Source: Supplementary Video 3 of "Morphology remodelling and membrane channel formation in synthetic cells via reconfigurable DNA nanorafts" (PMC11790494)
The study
The authors attach DNA origami "nanorafts" through cholesterol anchors to giant unilamellar vesicles (GUVs; artificial DOPC lipid vesicles, roughly 10–40 µm across, not living cells). The rafts are designed to switch between a near-square form (about 71 × 55 nm) and an elongated form (about 190 × 20 nm): "unlocking" DNA strands elongate them and "locking" strands return them to square. The authors ask how raft shape relates to the vesicle.

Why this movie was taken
It compares two additions to GUVs whose rafts had already been switched to the elongated form. Panel a (left): locking strands. Panel b (right): control, randomly sequenced DNA strands. Confocal fluorescence; green is most likely Atto488 on the rafts, the label given in the methods, though the movie does not name it. Single rafts are too small to resolve. The methods give 40 °C and nearly constant osmolarity for these experiments. The movie opens with a text card; a clock in minutes is at top right, reading 58.00 min in the last frame. Scale bar 10 µm.

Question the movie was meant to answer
What, if anything, happens to the vesicles over time after each kind of strand is added, and do the two panels differ?

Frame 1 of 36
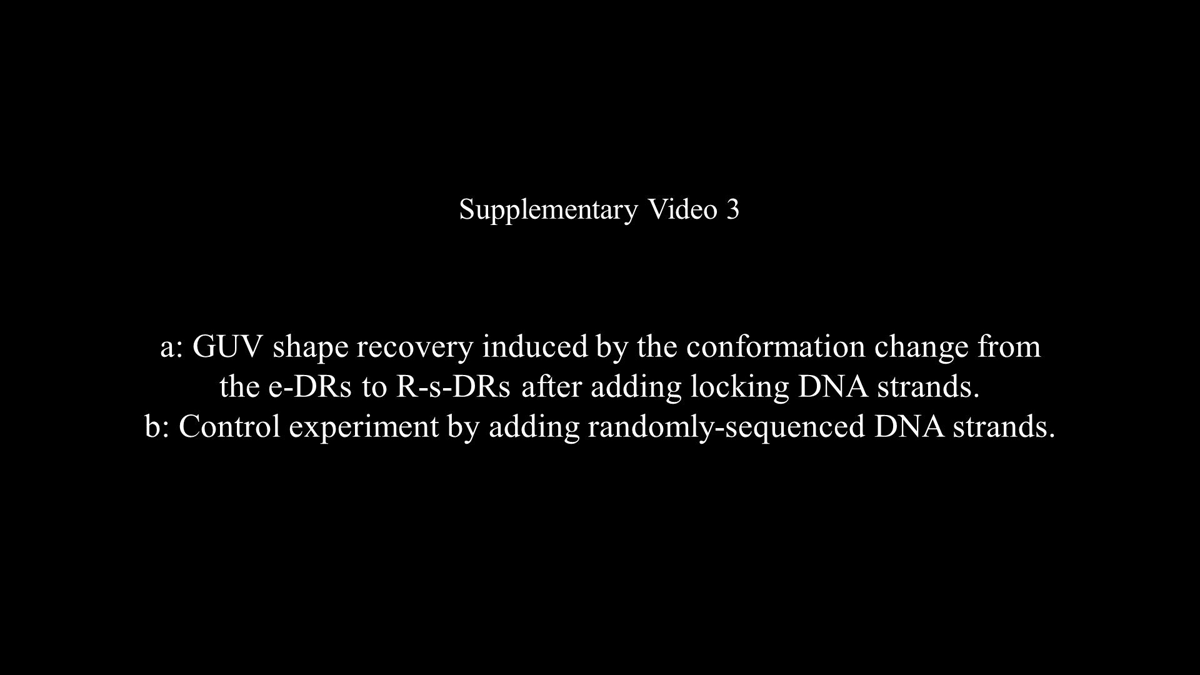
The system is a stripped-down synthetic cell: a giant vesicle bounded by a fluid DOPC bilayer, its outer face carrying DNA origami nanorafts held in place by cholesterol anchors that insert into the lipid. The anchored rafts can probably diffuse in the plane of the membrane. Each is a DNA machine: unlocking strands stretch it from a near-square plate into a rod roughly 190 nm long, and locking strands should pull it back by strand hybridisation. With no cytoskeleton or metabolism, vesicle shape depends on membrane area, enclosed volume, bending and whatever the bound rafts impose. Crowded rods may align and favour anisotropic curvature, but this is a guess: in other work straight origami bundles about 110 nm long, dense on DOPC vesicles, raised no tubules and at best gave flaccid, non-spherical shapes [PMC5824810]. If elongated rafts do bend the membrane, closing them might let bending elasticity round the vesicle again.

The experiment starts from rafts already elongated and tests reversibility. Random-sequence strands control for adding DNA, for heating and for time, since they should not fit the raft's locking sites.

No vesicle is visible yet; this frame is only the title card. It calls the locking-strand result "shape recovery" from elongated (e-DRs) to re-squared rafts (R-s-DRs), which implies that the vesicles begin deformed. That is the authors' claim, still to be checked against the membrane outlines.

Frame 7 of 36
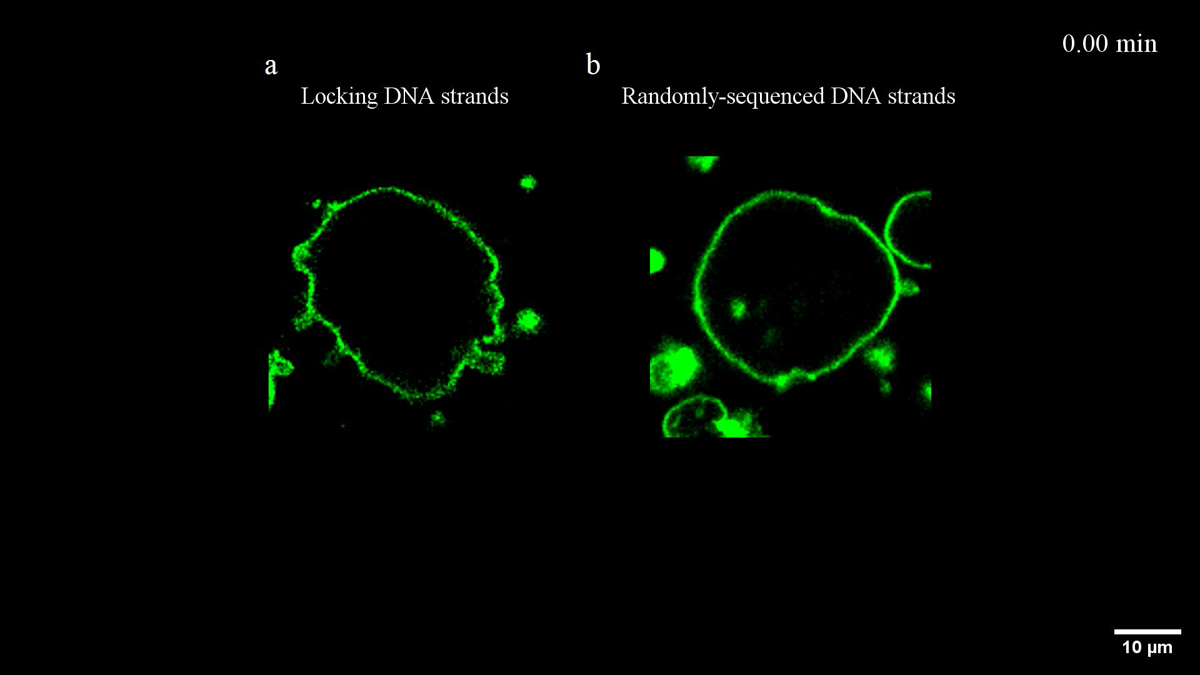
At time zero both vesicles, each about 30 µm across, are already out of round, as expected if elongated rafts hold the membrane in curvatures that bending elasticity alone would smooth away. The raft signal lines the rim and leaves the lumen mostly dark, which fits rafts anchored on the bilayer. The vesicle given locking strands is strongly deformed: its contour is scalloped, with concave stretches between small outward buds along its sides. Such folds need more membrane area than a sphere of that volume requires, so any rounding must either take in water or hide membrane in structures such as buds or tubes.

The control vesicle is less deformed, a blunt, slightly angular outline with a shallow dent and a kinked patch, and it touches a neighbouring vesicle. The two therefore start from different states, so each is best judged against its own beginning. No response to either strand can be read yet.

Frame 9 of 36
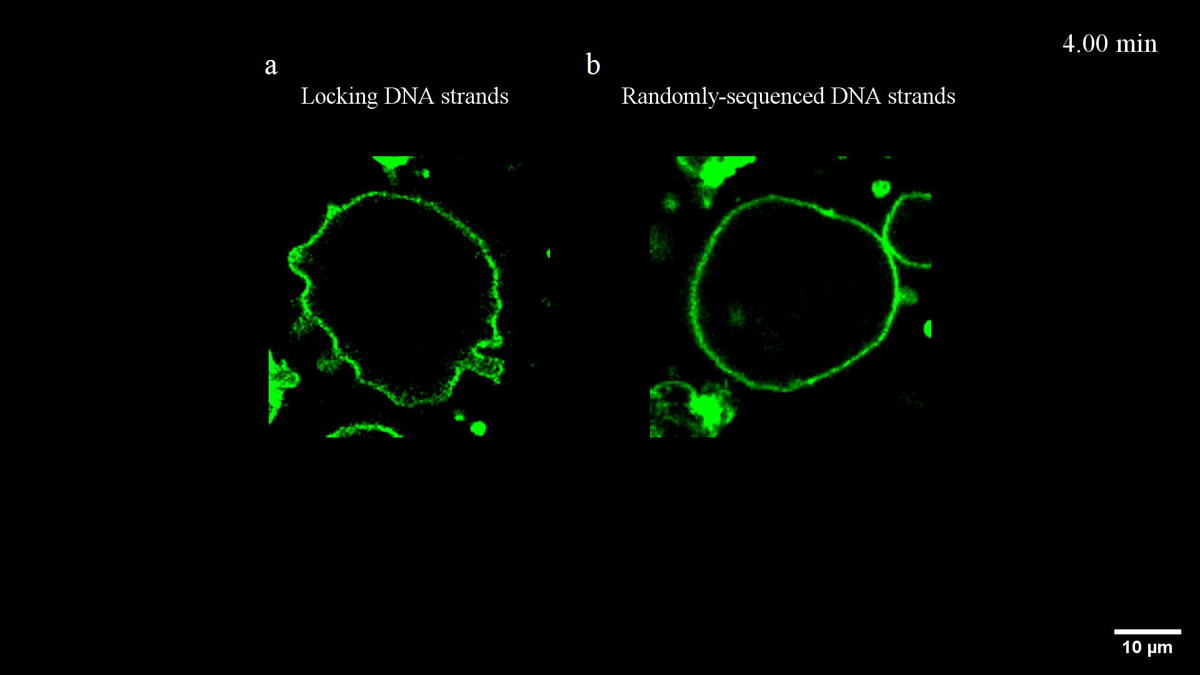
Four minutes in, the locking-strand vesicle is still strongly deformed. The bud on one flank, the notch beneath it and the deep fold on the opposite lower side all keep their places. A free fluid bilayer this size should relax or reshuffle such micrometre-scale bends within seconds to tens of seconds, so something is probably holding them, plausibly crowded elongated rafts. The flank above the fold has become somewhat straighter, but other stretches remain just as scalloped, so this is not yet recovery. Strands must still reach and hybridise with many rafts, and perhaps a large fraction must close before the membrane lets go; raft state itself is not visible here.

The control vesicle has lost the small kinked patch on its lower rim, mostly by 2 min, while its blunt, asymmetric outline and flattened side near its neighbour persist. Local smoothing thus occurs without locking strands, or the patch was attached material that left the optical section. Smoothing of small features alone cannot be credited to raft closure.

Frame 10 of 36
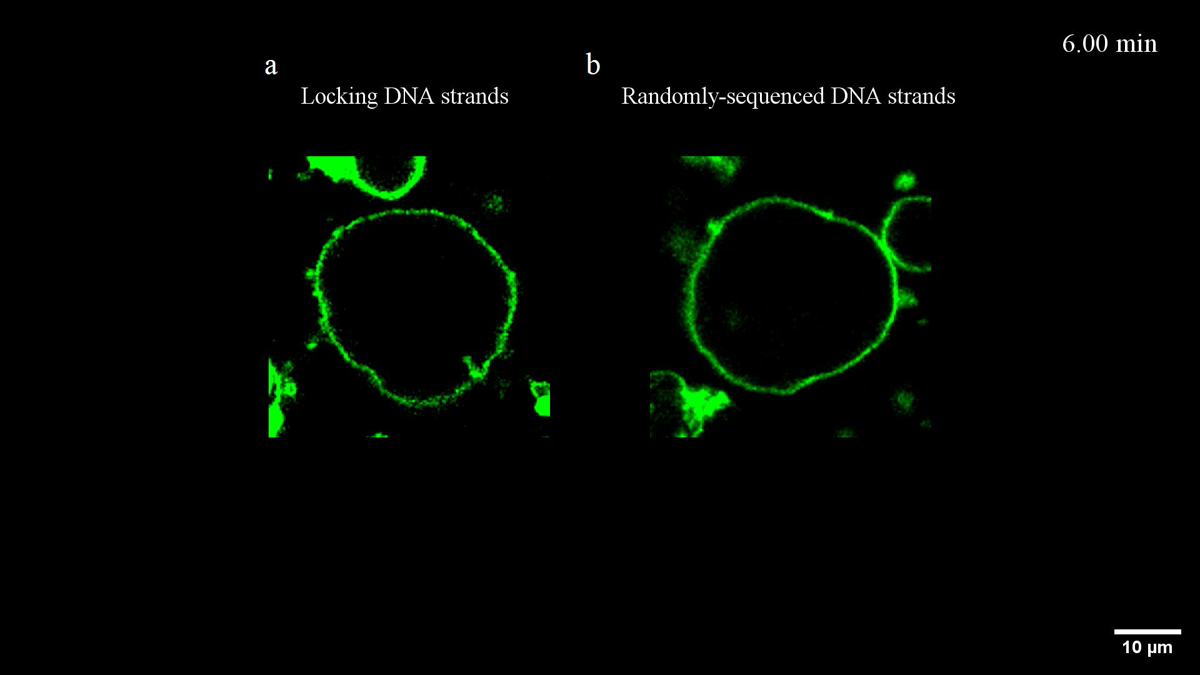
The vesicle given locking strands presents a much smoother outline than two minutes earlier: the large flank bud is gone, most scallops have flattened, and the deep fold has become a small tuft pointing into the lumen. The section falls from about 1.2 times longer than wide to 1.1. If the whole membrane smoothed, enough rafts may have closed for elasticity and tension to straighten a fluid bilayer quickly. The timing argues for caution, however. The vesicle has moved by 2–3 µm and different neighbours have come into view in the same step, so a new plane through the vesicle may now be imaged, one that misses the bud and fold. Raft closure is unseen, and this one step cannot separate release from a change of depth.

The cross-section is slightly smaller, not larger, so swelling is not evident. Spare membrane may sit in the tuft, in small stubs left outside the flank, or beyond this plane.

The control vesicle keeps its blunt outline and, if anything, gains a slight flattening low on one side, so time, heat and added DNA have not rounded it.

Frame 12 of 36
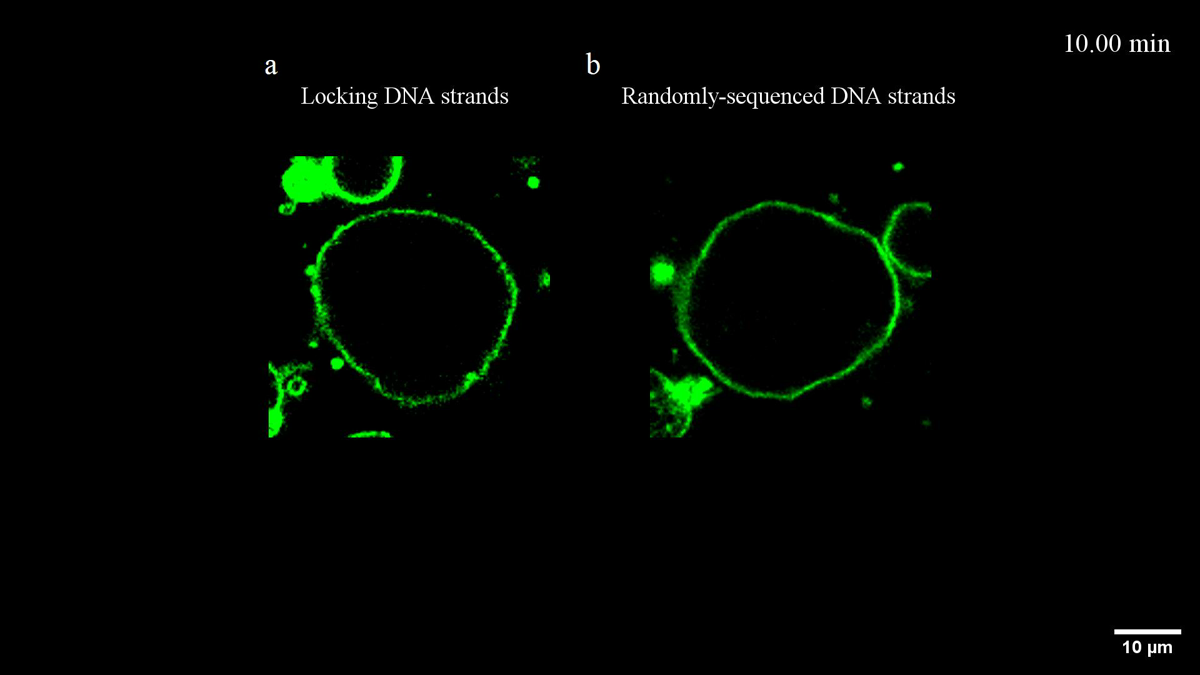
The vesicle given locking strands keeps smoothing in this section, now gradually. Its inward tuft shortens to a nub by 8 min and is only a bright spot on the rim by 10 min, while the dent on the opposite lower flank shrinks to a small kink. The vesicle stays in place between 6 and 10 min and its nearest neighbours remain in view, so this slow change is safer to read as local relaxation than the step before 6 min. The fold may be flattening into the membrane or drawing out of the section; the spot may be leftover folded bilayer or clustered rafts. The overall outline is not rounding further: the section stays near 30 × 29 µm and about 1.1 times longer than wide. Swelling is therefore not evident, and some spare membrane may sit in the small round bodies along its flank or outside this plane.

The control vesicle moves the other way, if anything: it widens from about 31 to 32 µm, and its straighter stretches and blunt corners become clearer. Random strands have not produced rounding.

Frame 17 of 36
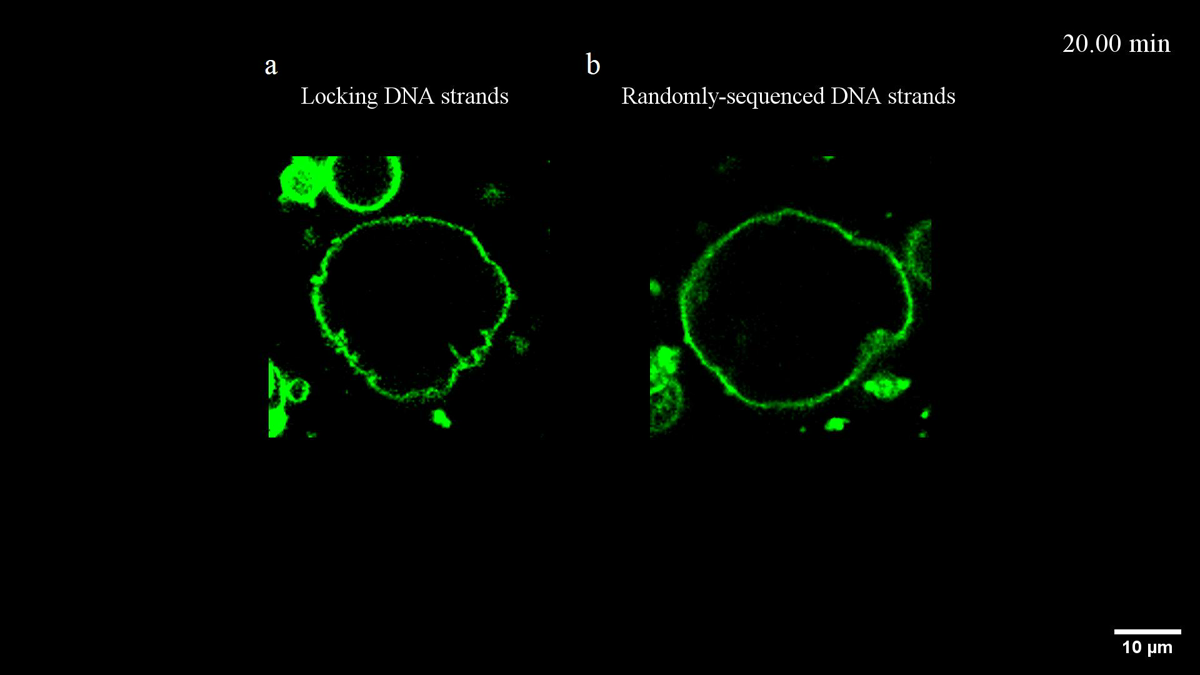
The vesicle given locking strands folds again, so its smoother outline at 10 min was not a lasting recovery. Kinks deepen low on both flanks by 12 min and become inward folds by 14 to 18 min, pinching the base into a lobe; by 20 min the lobe has broadened and both lower flanks are finely crumpled while the top stays smooth. The surrounding vesicles hold their places meanwhile, so this looks like membrane really refolding, though slow depth drift is possible. The folds form where the tuft and dent had been, which suggests that membrane there was still held, plausibly by rafts not yet closed. The section shrinks from about 29 to 27 µm, which fits a small loss of volume, membrane drawn into folds or a change of depth.

The control vesicle's section also becomes more dented: its lower flank on the side of the neighbour sinks into a concavity, its hazy raft signal probably marking membrane slanting through the section, and the upper shoulder sharpens. The neighbour's rim blurs over the same minutes, so the plane may be drifting into an existing dent. At 20 min neither vesicle is recovering, so the strands do not yet separate them.

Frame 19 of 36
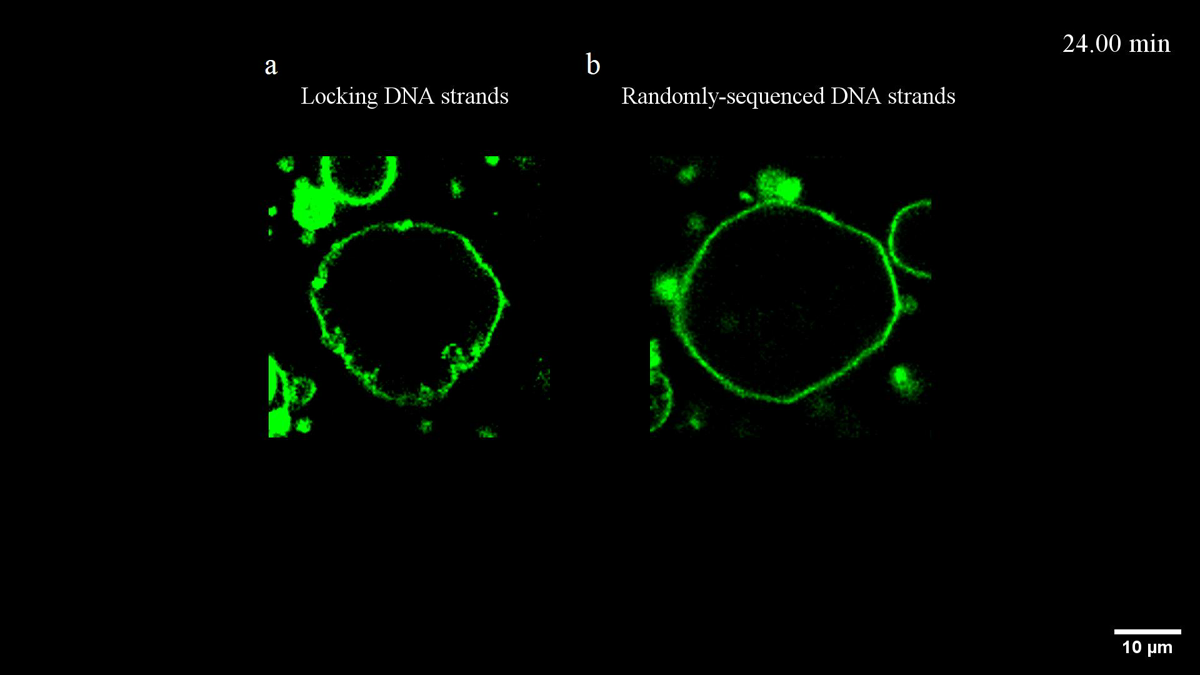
The vesicle given locking strands still holds its excess membrane in inward folds at 24 min. The fold low on one flank has gathered into a clump projecting into the lumen, and the opposite flank and base carry a row of smaller ones, while the top stays fairly smooth. The overall cross-section barely changes, so membrane is probably being rearranged locally, with rafts and lipid bunched in folds that do not relax. Locking strands have not yet rounded it.

In the control vesicle, the concavity deepens to 22 min, when a small raft-labelled body also shows inside the far flank; at 24 min both are absent, leaving a crisp, convex but angular outline with straight stretches and blunt corners. The neighbouring vesicle turns from a haze into a sharp rim in the same step, and the vesicle shifts by about 2 µm, so the optical section or the vesicles probably moved; this is not safe evidence of recovery. The concavity may lie at one depth, and its growth up to 22 min may have been the plane drifting into it. The persistent corners still suggest membrane that bending elasticity has not rounded.

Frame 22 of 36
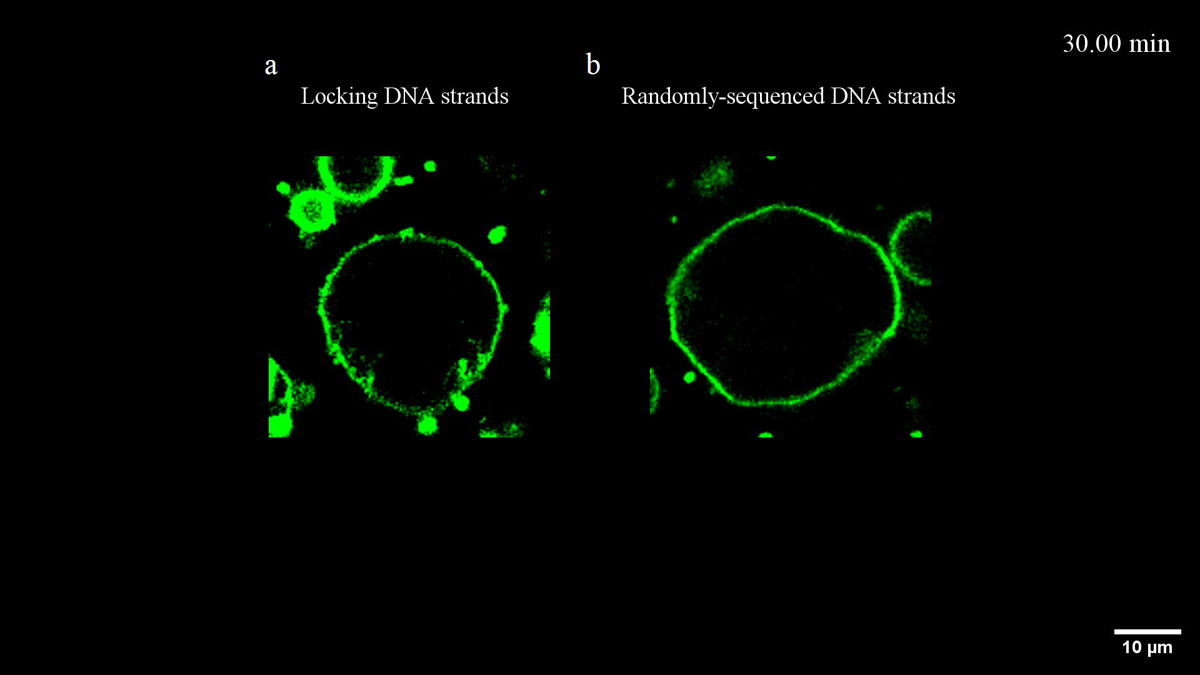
The vesicle given locking strands is now rounding at the scale of the whole body, although its membrane has not given up the local folds. Its angular flank softens into an arc, and its width shrinks slightly while its height holds, so the section goes from about 28 × 26 µm to nearly circular. The change is gradual and the nearest neighbours stay in view, so it is harder to blame on a jump in depth than the early smoothing. The inward folds low on both flanks persist but look looser and more granular, with specks scattered into the lumen at 28 min. Bending elasticity and tension can probably round the outline without swelling if spare membrane is stored in these folds, perhaps as unresolved tubes or small vesicles. That fits raft closure easing the large-scale deformation, but its persistence needs checking.

The control vesicle does not round: it stays about 33 × 30 µm. By 28 min its lower flank has straightened between distinct corners, a raft haze spreads inside that flank by 30 min, and a shallow dip remains near its still sharply focused neighbour. The concavity seen at 22 min may be returning to the section. The vesicles are only beginning to diverge.

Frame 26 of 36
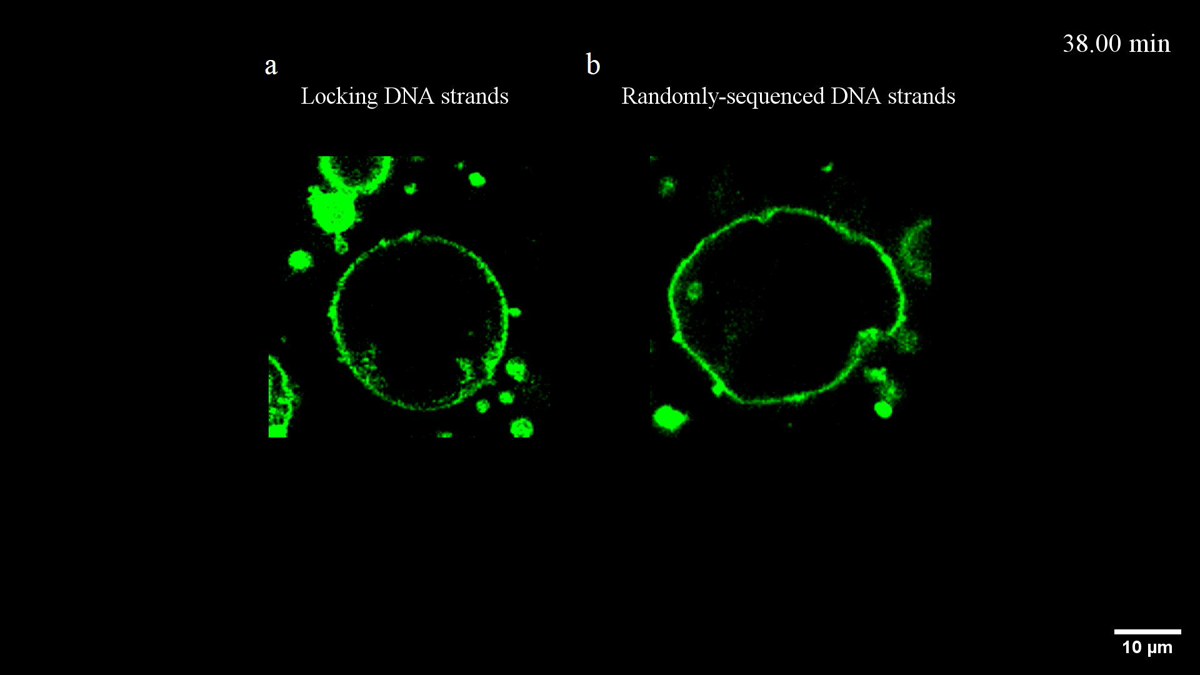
The vesicle given locking strands keeps rounding: its angular, pointed base is still there at 34 min but becomes a smooth arc by 36 min and stays so at 38 min. The section is nearly circular and about 26 µm across, slightly smaller than at 30 min, so swelling is not evident. The spare membrane probably remains in the raft-bearing folds low on both flanks, which look granular and briefly send a thread into the lumen at 36 min. Elasticity and tension are rounding the body while those folds persist, consistent with rafts closing and weakening their large-scale hold, though closure itself is not seen.

The control vesicle shows the dent on its lower flank again, growing from a hazy concavity at 32 min into a sharp, raft-rich notch by 38 min, in the place it occupied at 22 min; a small kink also forms at its top. The raft-labelled body inside its far flank returns as a haze and resolves into a ring, probably an invaginated pocket or internal vesicle, since rafts decorate the outer face. The neighbour's rim blurs meanwhile, so the plane is probably sinking into a standing dent rather than watching one form. Either way, the body has not rounded.

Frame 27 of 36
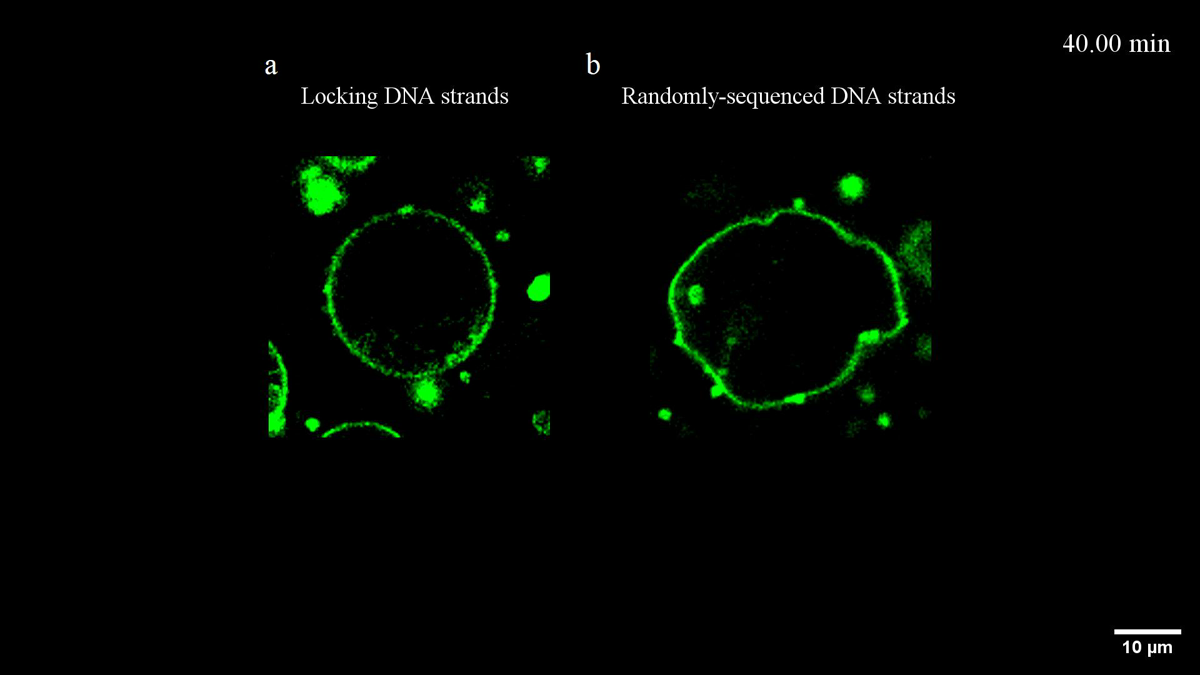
The vesicle given locking strands is now almost perfectly circular, its section only about 2% longer than wide, and its remaining folds look looser. The inward clump on one lower flank lies back against the rim, and the opposite one has thinned to scattered specks. This is what bending elasticity and tension should do once rafts grip the membrane less, probably because more have closed. The section is smaller again, about 25 µm, so swelling still does not explain the rounding. However, the vesicle has moved about 4 µm and its neighbours have changed in the same step, so a different depth could account for both the smaller section and the looser folds.

The control vesicle keeps its size but its section becomes more lobed: the kink at its top widens into a step, the shoulder toward its neighbour dips, and the raft-rich notch stays sharp, while the body inside its far flank brightens. The neighbour is now only a haze, so part of this may be a deeper plane. Concave bends at several sites still fit elongated rafts holding spare membrane in curved shapes, with no sign that random DNA releases them.

